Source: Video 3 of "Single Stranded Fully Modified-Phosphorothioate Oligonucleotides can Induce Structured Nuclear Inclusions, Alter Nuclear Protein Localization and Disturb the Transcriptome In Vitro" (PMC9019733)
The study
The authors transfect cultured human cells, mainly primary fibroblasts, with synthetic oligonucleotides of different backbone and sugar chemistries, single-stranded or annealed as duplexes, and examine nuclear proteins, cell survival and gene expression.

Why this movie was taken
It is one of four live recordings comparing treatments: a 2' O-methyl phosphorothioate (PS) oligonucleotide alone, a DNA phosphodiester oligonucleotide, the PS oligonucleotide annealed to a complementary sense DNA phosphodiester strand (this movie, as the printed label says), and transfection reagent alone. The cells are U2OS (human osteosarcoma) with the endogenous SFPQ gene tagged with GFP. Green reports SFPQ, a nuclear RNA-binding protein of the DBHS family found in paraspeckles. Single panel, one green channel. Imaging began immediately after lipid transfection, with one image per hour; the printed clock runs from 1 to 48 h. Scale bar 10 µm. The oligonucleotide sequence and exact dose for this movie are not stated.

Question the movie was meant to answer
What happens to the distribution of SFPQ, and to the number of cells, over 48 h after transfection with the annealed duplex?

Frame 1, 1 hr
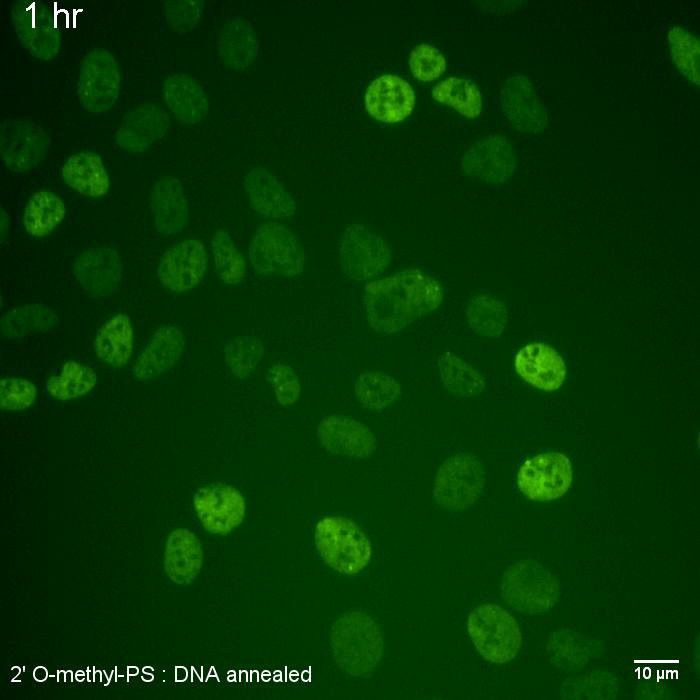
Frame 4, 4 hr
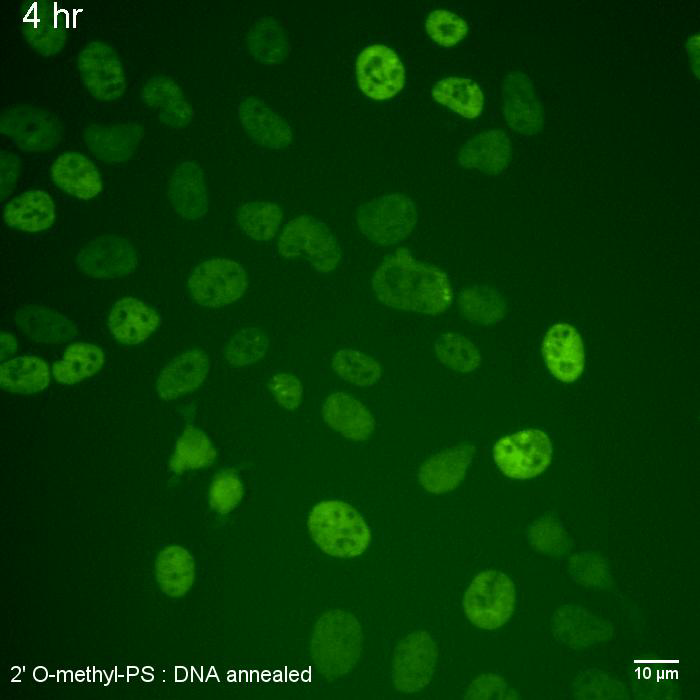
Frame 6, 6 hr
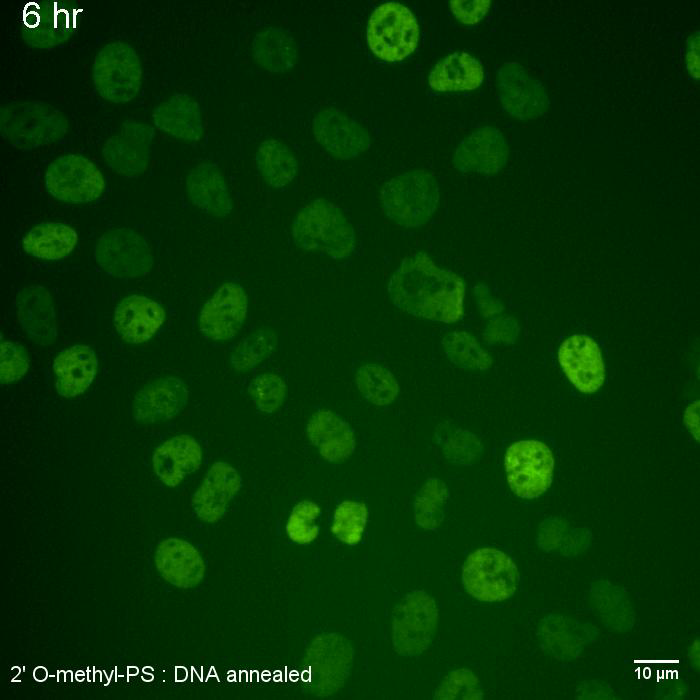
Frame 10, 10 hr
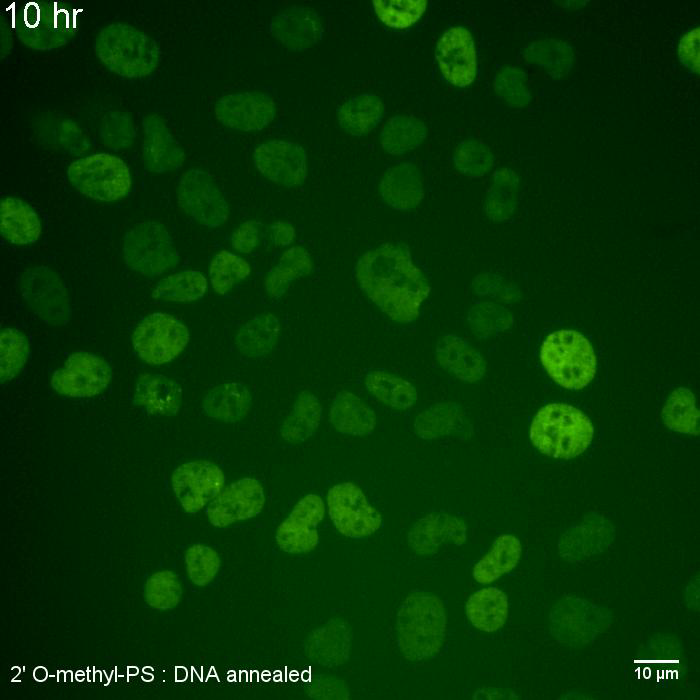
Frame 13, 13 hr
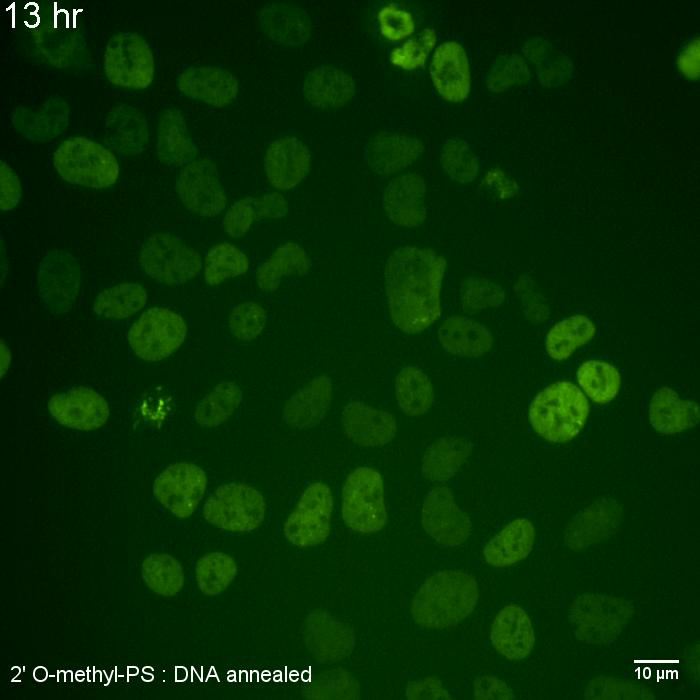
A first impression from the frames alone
SFPQ puncta stay clustered at one nuclear pole and reappear in that polar pattern after two rounds of mitosis. Frames: puncta sit along one edge at 1-4 h and along another edge at 11-17 h. After the 17-18 h division they occupy the matching lower tips of both sister nuclei (21-28 h), and one-sided clusters persist in three descendants to 48 h. Most neighbours have none or scattered faint foci. Mitosis disperses SFPQ, so the pattern is rebuilt rather than simply carried. Knowledge: paraspeckles form at NEAT1 transcription sites. Inference: this lineage may carry extra or clustered NEAT1 loci, for example an amplified or rearranged chromosome, placed at one pole by the post-mitotic chromosome arrangement. That would make it a genetic trait of one subclone of unstable U2OS cells. The foci predate substantial oligonucleotide delivery.

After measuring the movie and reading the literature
Protein dots keep one side through cell division
In one large, misshapen human cancer cell, bright dots of the RNA-binding protein SFPQ sat at one end of the nucleus, faded at division, and came back on the matching side in one daughter clearly and in the other only weakly; the cause is untested.

What cannot be tested comes first: the movie has one green channel and no NEAT1, DNA, centromere or lamin label, so neither the nature of the dots nor their cause is shown. It is also one lineage, and the statistical test mostly fails in its second generation.

A large, misshapen nucleus near the centre carries bright SFPQ dots near one end from the first time point. In 17 of 17 hours before division their average position is far off centre, and in 14 random placement would rarely give it. The dots are strong at 1-4 h, faint at 7-12 h and clear again at 13-17 h. The cluster turns gradually, and where measurable it lies roughly opposite the darkest void (one outlier), so a turning nucleus is simpler than a move to another edge. By a sensitive criterion, 1 of 26 long-tracked nuclei here (this one) and 0 of 44 in two control movies have such a lasting cluster. A stricter threshold finds 0 of 26, so the rarity depends on sensitivity.

At 18 h the dots have low contrast. One sister then has a cluster at its lower tip in 8 of 8 frames from 21 to 28 h (p <=0.04 in 5), pointing as the mother's last cluster did and lying 48-91 degrees off the sister-to-sister axis. The other sister is weak: none or one dot in 4 of 8 frames, the opposite direction in one, significant in only two, and no polarity at 30-32 h. 'Matching tips of both sisters' is therefore only partly right. Only this weak sister divides again. Its daughters gain edge dots within two to three hours, but off-centre placement is significant in only 6 of 16 and 5 of 16 frames. One-sided clusters at 48 h in three descendants are seen by eye.

A chromosome region that kept its flank through the first division would explain the clear sister. A local lobe defect is a close rival: with reagent alone, in one abnormal division, dots arose in a lobe of cells whose mother had no such cluster. That shows the oligonucleotide is not required for lobe-restricted dots. The proposed clone with extra NEAT1 loci is untested.

The paper prints four stills of this movie and marks another cell (Supplementary Fig. S3); Figures 2, 6 and 8 show drug inclusions or duplex controls. The nearest study I opened found that labelled chromatin poles mostly scatter in daughters. What remains is a modest lead needing more lineages and labels.

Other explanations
(1) A local defect of envelope, lamina or segregation in one lobe makes a compartment where SFPQ condenses, without inherited chromosome order: about 30%. For: in 1 reagent-only division foci arose anew in a lobe or micronucleus-like body; nuclei here are lobed. Against: the foci in the main movie lie within the main nuclear body. Untested: no lamin or DNA marker.
(2) Focus or nuclear thickness (one end in plane; single view, no z): about 15%. For: contrast falls at 7-12 h and returns; A and the granddaughters are inconsistent. Against: neighbours look in focus and B's tip is sharp for many hours.
(3) Early oligonucleotide-induced SFPQ foci: about 10%. For: the paper reports a small percentage of inclusion-bearing cells with the 2'O-me:DNA duplex (Fig. 8E, fibroblasts), and Fig. S3 marks a filament-bearing cell in this movie. Against: foci are present at 1 h, the paper reports inclusions within 5 h that take up the nuclear SFPQ, and this lineage keeps diffuse SFPQ and divides. The movie starts after transfection, so no untreated baseline of this cell exists.
(4) Chance or detector noise: about 5%. Against: mother p <=0.005 in 14 of 17 frames; but the 1 of 26 rarity depends on the sensitive threshold.

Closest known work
Nearest opened: PMC2658736 (passages). Photoconverted chromatin at a nuclear pole, sector or half of HepG2 cells was followed through mitosis; mother-like patterns in daughters were infrequent. It reviews opposing claims (Gerlich 2003, Essers 2005 against Walter 2003), known here only through it. Same: asks whether a nuclear pole is kept. Differs: chromatin, not SFPQ foci. Left as new: only one example of SFPQ foci returning on the same flank after one division, with a weak second sister.
PMC7452982 (opened by keyword): live NEAT1 tagging; no match for mitosis, daughter or U2OS.
PMC1750936 (opened): aggresome inheritance by one daughter only; differs, as here both sisters regain foci.
PMC6795522, PMC3206950, PMC8605325 (search abstracts only, not opened): peripheral chromatin through mitosis; micronuclei and envelope defects.
PMC9019733 (source, opened). Searches in checks showed no report of one-sided paraspeckles through divisions; the search covers titles and abstracts only.

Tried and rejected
All-nuclei polarity at low contrast: rejected, since texture gave >=3 'foci' in many nuclei (for example 30 of 43 at 1 h). First run gave no output. Void-angle test stopped at 9 h when no focus exceeded threshold. B and A2 masks leak or break after about 36 h. A masks at 21-28 h in a check were broken and were redone, which still left A weak. Frame-wide check: colour-balance shifts (frame 12 red mean 12.2; frames 30-34), no repeated frames among those sampled; green channel used mainly. Division-2 foci were not measured against their division axis.

